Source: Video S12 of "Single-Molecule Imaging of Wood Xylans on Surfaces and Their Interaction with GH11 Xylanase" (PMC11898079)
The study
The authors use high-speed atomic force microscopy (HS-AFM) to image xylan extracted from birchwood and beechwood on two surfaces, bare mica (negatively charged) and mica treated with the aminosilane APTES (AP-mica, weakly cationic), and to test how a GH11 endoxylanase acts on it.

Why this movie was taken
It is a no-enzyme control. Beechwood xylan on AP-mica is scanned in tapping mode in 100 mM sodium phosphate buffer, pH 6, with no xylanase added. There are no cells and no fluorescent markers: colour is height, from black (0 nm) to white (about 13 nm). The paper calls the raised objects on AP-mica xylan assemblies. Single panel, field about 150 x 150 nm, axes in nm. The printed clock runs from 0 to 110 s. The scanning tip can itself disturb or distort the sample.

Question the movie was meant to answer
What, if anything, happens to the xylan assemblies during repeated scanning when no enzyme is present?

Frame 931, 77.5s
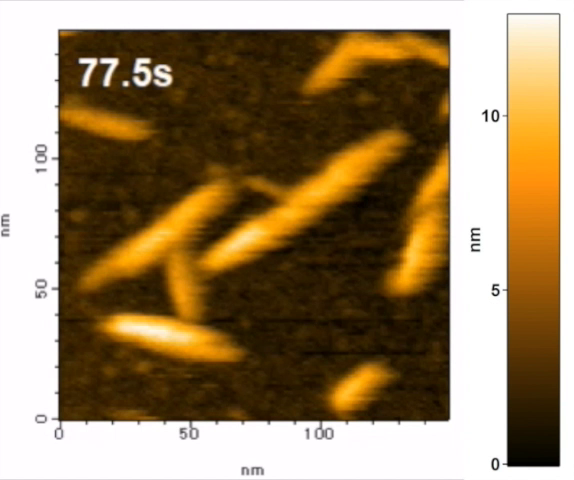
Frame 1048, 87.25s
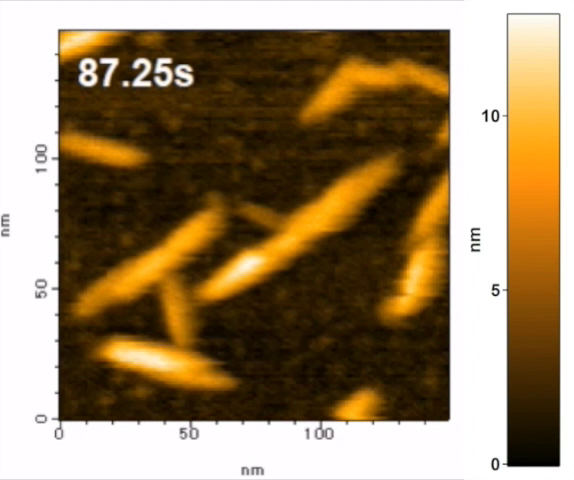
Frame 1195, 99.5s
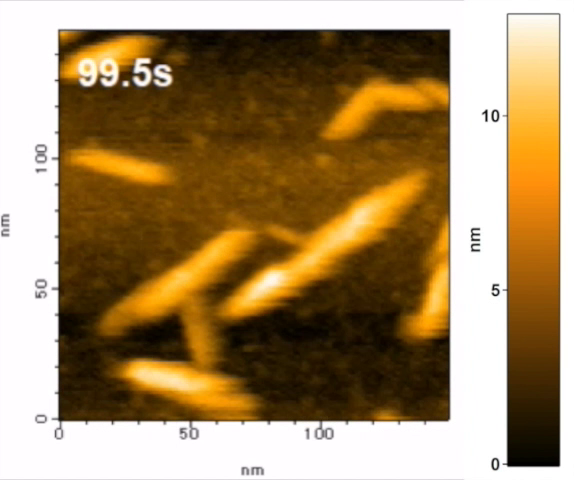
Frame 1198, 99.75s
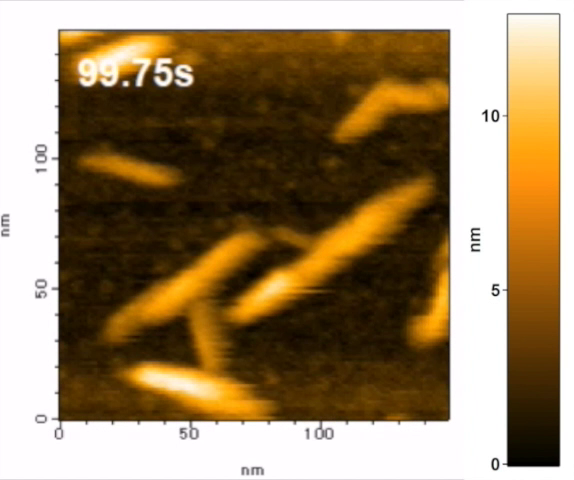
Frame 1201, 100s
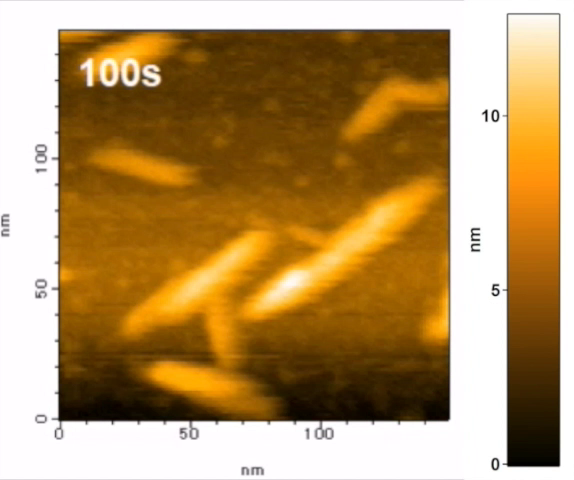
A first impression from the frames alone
Every rod becomes about a quarter taller in one scan, soon after xylan is swept from the tallest assembly. Seen: between 66.5 and 66.75 s all rods gain relief together and keep it to the end. Bare surface rises only slightly, and its fine grain looks stronger afterwards. The long rod's half-height width hardly changes. The tallest assembly had begun breaking up about 3 s earlier. Established: tapping can compress soft hydrated polymer. Inference: the tapping became gentler, or the tip changed. One specific possibility is that swept xylan stuck to the tip, so tip and rod then repelled each other more than tip and bare surface. A gain proportional to height would suit reduced strain or a scale change, while a constant gain would suit a changed tip-surface offset.

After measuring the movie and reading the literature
Rods brighten because movie colours rescale each frame
The rods seem to grow taller in one scan, but each movie frame appears to be recoloured so that its own highest point is white, so when the tallest clump disappears everything else brightens without growing.

Raw heights, setpoint logs and export settings are not available, so the cause below is inferred. The question is whether xylan rods on AP-mica really gain height together in one scan, as they would if the tip pressed less on hydrated polymer.

The brightening is there. Three central rods, registered frame by frame, have a gain of 0.945±0.030 before 66.5 s (108 frames) and 1.252±0.037 after 69 s (161 frames), a 1.32-fold rise within one or two scans. Six of six measurable rods rise, by 1.13 to 1.37, with little change in half-height area. Fine grain on the bare surface grows by the same factor, 1.33-1.36, which decompressing xylan or a fouled tip would not be expected to cause (inference).

What hardly changes is the brightest point. It stays near 12.5 nm on the printed bar. It is off the central rods in 108 of 108 earlier frames, mostly on the unstable assembly at the top edge, and on the rods in 84% of later frames. That is how a picture behaves when every frame is stretched to fill the palette. Pre-step frames alone predict a gain of 1.31 (1.28 for the last 3 s); observed 1.32 and 1.29. In frame 820 a bright streak appears and the rods dim again, then recover. The birch control, S11, shows steps of 1.2-1.4 in both directions while its maximum stays near the top of the bar.

The paper's figures agree. Four of four panels matched by eye to control-movie scenes have bars unlike the movie's: Fig. 1d, S3j and S3k end near 10.9, 10.9 and 11.4 nm, not 13, and Fig. 1c near 14.7 nm, not 11.7. The movie bar is fixed while the real scale varies.

Against this reading, later gain fluctuations do not follow the excess of the field maximum (rho 0.08, and -0.20 before 100 s), and rod ratios are not perfectly equal. Apparent outside maxima after 100 s are clock text, and the clock hides the tall assembly at 13-24 s. A real change of a few percent could remain.

The text passages I read report no step and cite the movie only for stability. Height does vary with tapping settings elsewhere, and consistent contrast between HS-AFM frames is a known processing goal. For this movie and S11, colour should not be read as absolute height across frames. The loss of the tallest assembly is a separate event.

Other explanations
1. Real softer tapping / less compression of hydrated xylan. For: common to 6 of 6 rods; object ratios are unequal; Methods state set-point 80% of about 2 nm free amplitude. Against: gain lands on the palette ceiling, grain rises by the same factor, brief reversal at 68.25 s, similar up-and-down steps in S11, bars wrong in 4 of 4 matched panels. A few percent of real change cannot be excluded. 2%.
2. Xylan-fouled tip changing tip-rod repulsion. For: the tallest assembly was being disrupted. Against: expected to be offset-like and material-dependent (inference), but bare-surface grain shares the gain. 1%.
3. Fixed colour scale with clipping plus a z-calibration change. For: clipping would also pin the maximum. Against: only a few pixels exceed 12 nm in most pre-step windows (median 12-13 of about 37,000; 44 at 25-34 s), and published bars differ by scene. 1%.
4. Background flattening. For: banded and tilted frames; it may explain part of the unequal object ratios for rods sharing scan lines with the tall assembly (untested). Against: it moves the offset and does not by itself give a shared 1.3 gain. Under 1% as the main cause.

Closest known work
Nearest opened: PMC3512124 (passages), an HS-AFM movie-processing method giving consistent offsets and contrast settings between frames. Same: addresses the frame consistency whose lack would create this effect. Differs: nothing on xylan or on this step.
PMC11898079 (source, passages and figures opened): same data; step not reported, but its figure bars expose the mismatch.
PMC6523151 (passages): measured DNA height depends on free amplitude and set-point (1.1-1.5 nm). Same: the physical effect the first reader invoked. Differs: deliberate setting changes and real heights.
PMC5433196 (abstract opening only): peak-force scaling, relevant to the rival only.
What is left as new: no biology; only the note that this movie's printed bar does not fit its published scenes.

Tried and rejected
- Post-step correlation of gain with field-max excess: no positive relation. Part of the excess after 100 s is the clock text, but the negative rho before 100 s (-0.20) remains unexplained.
- Early scene changes as extra tests: from frame 22 gain 1.01-1.08 with grain x1.2-1.3 on 28-34, inconclusive; registrations across 5.75-6 s failed, r 0.47-0.62.
- First cross-movie calculation returned no output; redone in a check.
- Uniformity of the gain over separate objects: not met exactly.
- Literature searches found no report of the step or of this autoscale artefact in HS-AFM.

